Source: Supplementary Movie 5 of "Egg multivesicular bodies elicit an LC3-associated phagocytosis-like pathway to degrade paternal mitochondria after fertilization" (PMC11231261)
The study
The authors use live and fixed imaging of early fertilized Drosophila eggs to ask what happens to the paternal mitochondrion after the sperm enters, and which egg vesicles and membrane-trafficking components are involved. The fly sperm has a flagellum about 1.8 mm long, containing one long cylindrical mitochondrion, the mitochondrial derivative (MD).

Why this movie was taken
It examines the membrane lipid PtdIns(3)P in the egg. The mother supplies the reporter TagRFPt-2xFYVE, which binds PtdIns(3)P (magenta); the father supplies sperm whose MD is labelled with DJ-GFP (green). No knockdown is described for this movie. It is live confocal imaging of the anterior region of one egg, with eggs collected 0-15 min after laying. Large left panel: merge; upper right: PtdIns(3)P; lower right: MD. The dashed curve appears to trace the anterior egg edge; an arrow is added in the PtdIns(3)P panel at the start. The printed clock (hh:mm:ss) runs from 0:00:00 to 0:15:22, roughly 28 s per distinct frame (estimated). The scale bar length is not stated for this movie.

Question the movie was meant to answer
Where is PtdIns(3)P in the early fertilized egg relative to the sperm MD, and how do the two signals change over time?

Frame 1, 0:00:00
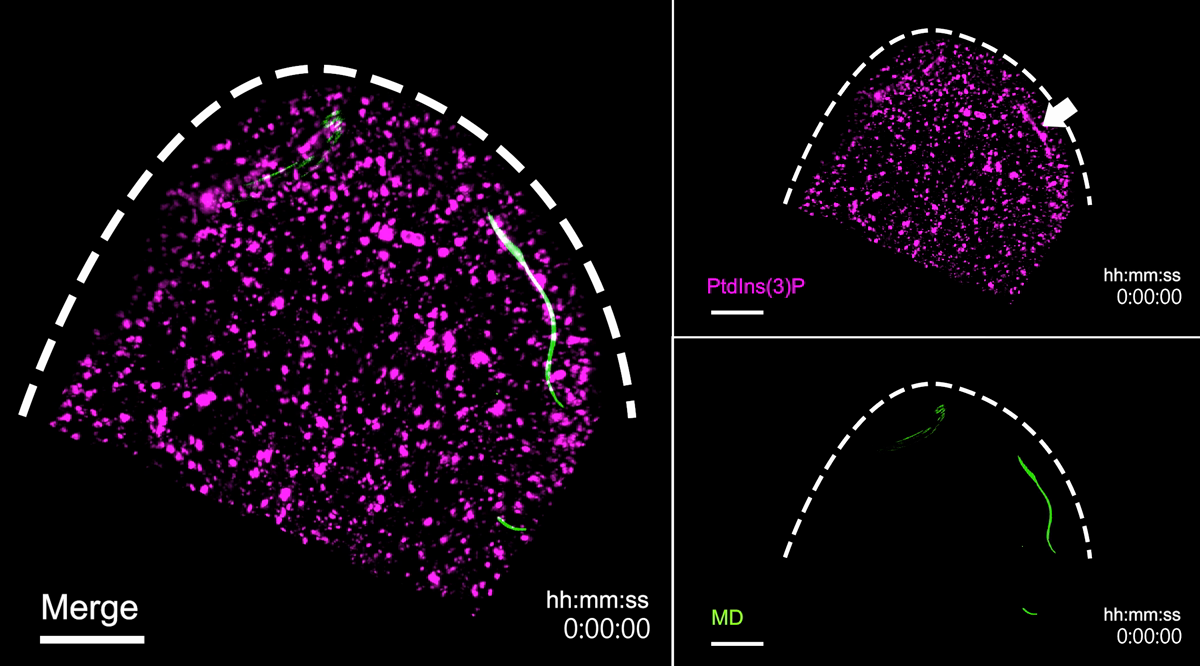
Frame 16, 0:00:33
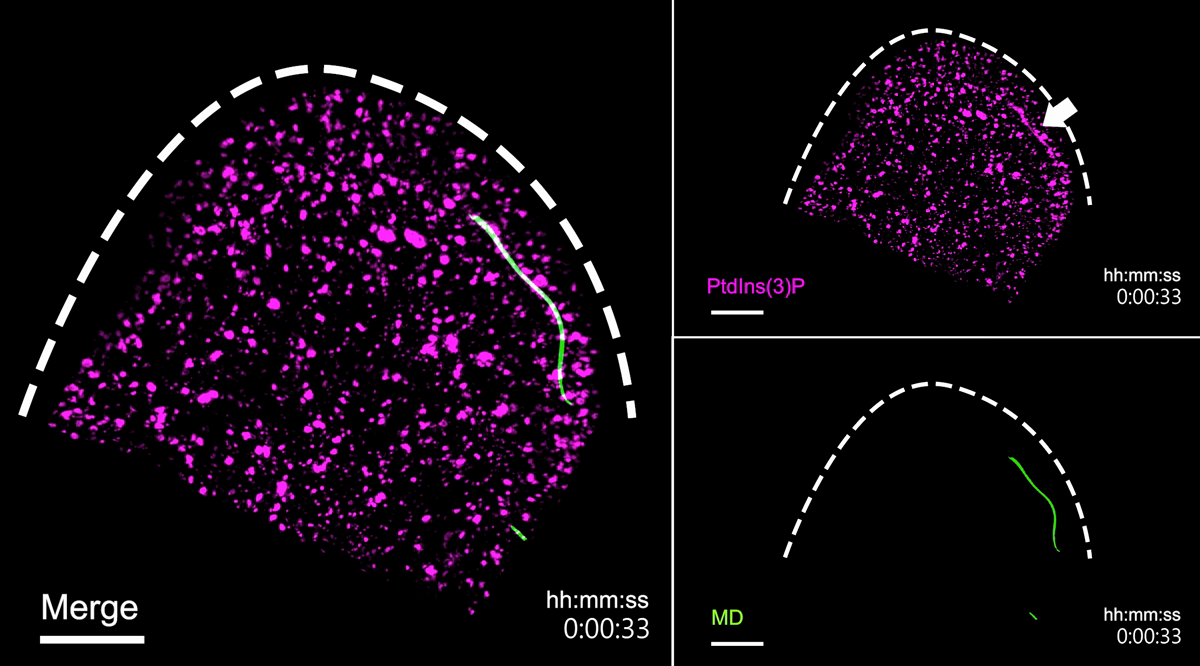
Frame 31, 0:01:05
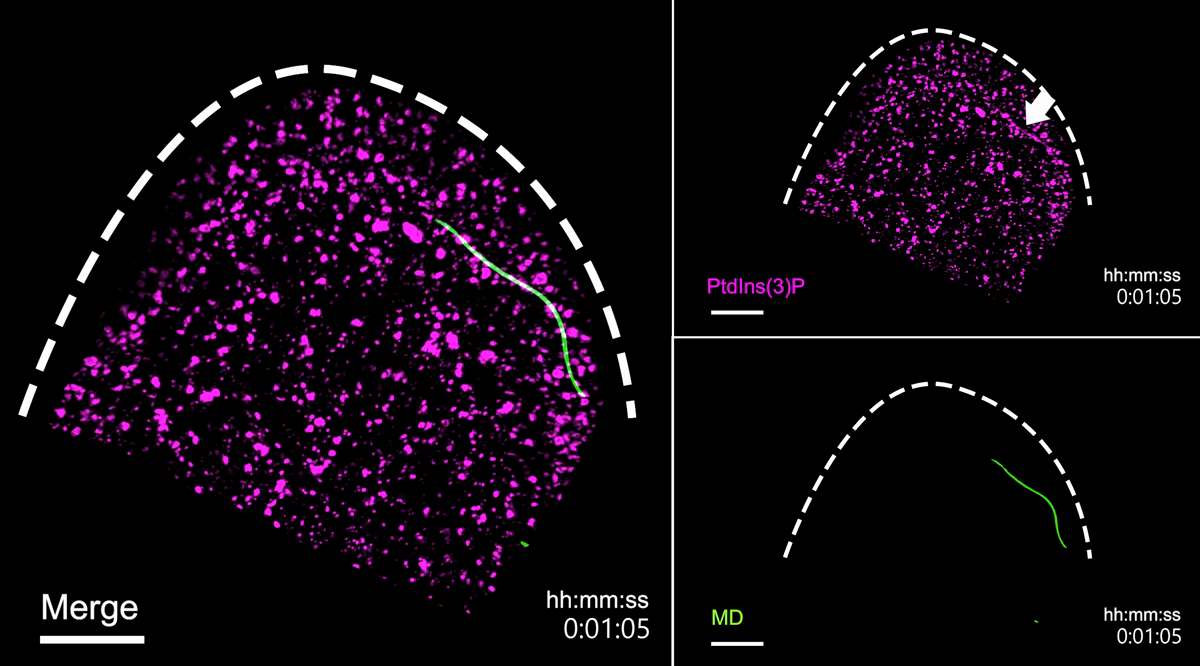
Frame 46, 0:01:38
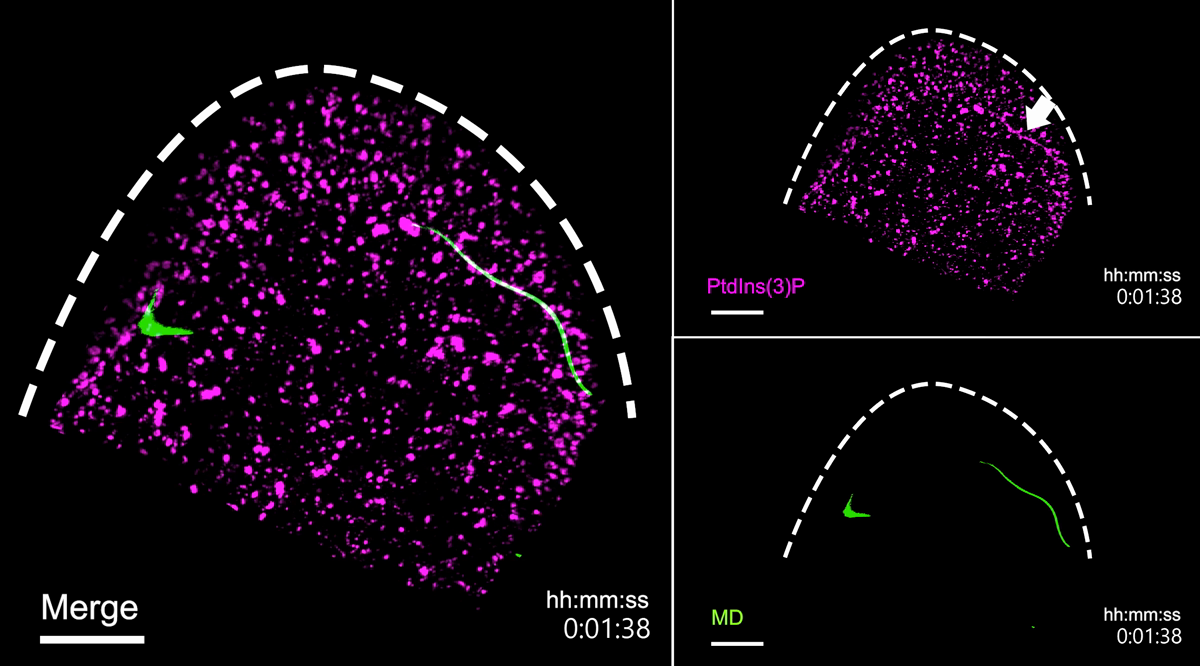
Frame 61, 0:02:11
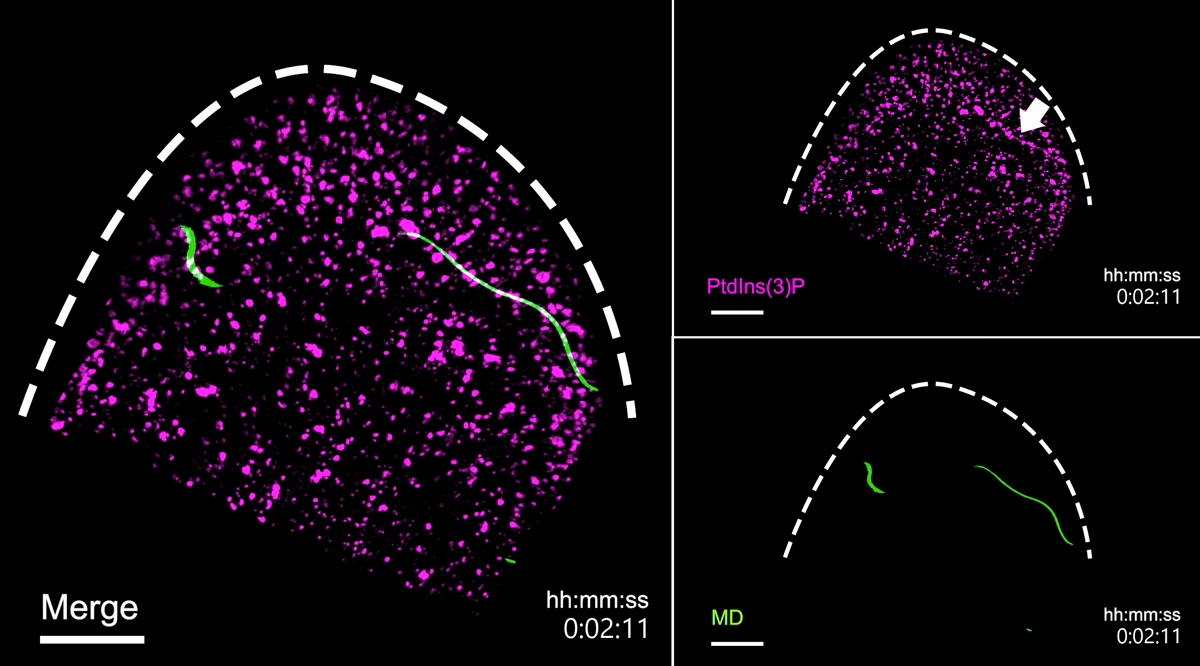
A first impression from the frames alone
The egg interior clears of PtdIns(3)P bodies, leaving a subcortical belt with a distinct inner boundary. Frames: bodies are spread through the whole imaged region at the start. The deep cytoplasm then loses nearly all its large bodies and keeps small sparse puncta, while the layer under the cortex remains crowded. The change is progressive and strongest during the peripheral stream. Inference: the newly laid egg may sort endosomes by size or cargo into a peripheral layer, perhaps by cytoplasmic flow or motor transport. This would also change which vesicles the MD can meet according to depth. A slow change of focal plane could contribute.

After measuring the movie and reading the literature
Fly egg core loses membrane vesicles after laying
In two newly laid fly eggs, each with a different vesicle marker, labelled vesicles faded from the imaged core within about 15-20 minutes while a layer under the surface stayed crowded; a shift in focus is not excluded, and the movies do not show that the core vesicles travel to the layer.

What cannot be tested comes first. None of these movies records depth, yolk or a focus reference, and none shows an unfertilized egg, so the cause of the change stays open.

The change itself is in the pixels. When this egg is first imaged, bodies carrying the PtdIns(3)P reporter fill the view; fifteen minutes later they crowd a layer about 10 um deep around a nearly empty core. Deep signal falls by 90% and large deep bodies from 70 to 1, while the belt loses 42%, mostly late. By 8:46 the core has lost three quarters and the belt an eighth, so bleaching is not enough. The boundary does not sweep as a front, though it shifts in some sectors.

A second egg with another label, Rubicon-eGFP, does the same: core signal falls threefold by 18:20 while the belt holds. That makes 2 of 5 testable eggs. The PtdIns(3)P and Rubicon egg of Movie 6 has a dark core at time zero, and the two Atg8a eggs have wandering belts from the start. Older age at first imaging could explain this, but that is a guess.

A drifting plane is the serious rival. A deeper plane should widen the outline; the outer edge moved inward in two sectors, stayed in one and moved outward in one. In the Rubicon egg a single large ring stays sharp in the core for over 20 minutes while clusters around it vanish, but steps at 13:42 and 25:09 look like refocusing, and projections weaken the test. Optical masking by yolk is also possible.

The first reader suggested sorting into the periphery. Belt and middle-zone vectors point outward, about half of tracked deep patches move outward by more than 1 um, and the Rubicon belt gains area. Against this, the Movie 5 belt sum never rises, the median deep displacement is about 1 um or less, and patches fade to a fifth. The tracks are imperfect. Loss from the imaged core is shown; transport into the belt is not. Sorting by size is not shown, since small puncta fall too.

The source shows a belt in Fig. 3a without describing it in the passages found; its supplementary figure pages were not viewed. The nearest known case is peripheral enrichment of lipid droplets in fly embryos. What may be new is the organelle and the early time. Full-depth stacks with a yolk marker, in fertilized and unfertilized eggs, would decide it.

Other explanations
1. Focal or stack shift from a plane through the cortical shell to a deeper one (about 0.3). For: no depth record; live frames may be maximum projections (Imaris MIP in Methods); MD segments move through the view; abrupt steps in Movie 2 at 13:42 and 25:09; the outer edge moved outward by about 18 px in one of four sectors of Movie 5. Against: it moved inward in two sectors and was unchanged in one at the end (noisy); in Movie 2 one large ring stays sharp in the core from 4:33 to about 27 min while clusters around it vanish, which only bounds the shift to the stack thickness.
2. Optical masking by yolk in the core (about 0.15). For: diffuse Atg8a signal is also dark in the core of Movies 8 and 9. Against: deep bodies start as bright as belt bodies; the ring stays bright.
3. Bleaching plus threshold (about 0.05). For: both regions fade late. Against: early loss is regional.
4. Flow- or motor-driven sorting into the belt is one mechanism within the best explanation (about 0.2 of the total); evidence both ways is given there.
5. Reporter-caused aggregation: the authors say Rubicon vesicles aggregate when the PtdIns(3)P reporter is expressed. It may explain large clusters in Movie 5, not the clearing in Movie 2, which lacks that reporter.

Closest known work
Nearest opened: PMC10449164 (Kilwein, Dao and Welte 2023): fly-embryo lipid droplets go from homogeneous to peripherally enriched, first by actomyosin bulk flow and then by microtubule motors, while glycogen and yolk vesicles end in the core. Same: evenly spread organelles become peripheral. Differs: lipid droplets, and flow timed to nuclear divisions and cellularization. Left as new: the same kind of pattern for PtdIns(3)P and Rubicon endosomes within 15-20 min of first imaging, in 2 eggs.
PMC4229129 (opened in passages): microtubules in the outermost 20 um of the anterior half from nuclear cycle 1, absent in unfertilized eggs; a possible track, no endosomes studied.
PMC11231261 (source, opened in passages): shows a belt in Fig. 3a and the movies, not the clearing.
PMC10645513 (not opened, abstract): cortex-driven cytoplasmic flow model for nuclei. PMC8024676 (not opened, abstract): Mauve and Rab5 in yolk granules. Reed et al. 2022 on yolk granule tubulation is cited by the authors; a search did not find it.

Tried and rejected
Uniform bleaching or display threshold: rejected as sole cause (75% deep v 12% belt loss by 8:46). First outer-edge measure caught the dashed line; the sector-wise replacement is noisy and mixed. A travelling front was looked for and not found. Block-matching control passed 22 of 200 unrelated patches. A general repeat was rejected: 3 of 5 testable eggs do not show progressive clearing. Movie 2 images from 25:09 on were not relied on because of the step in the profile.

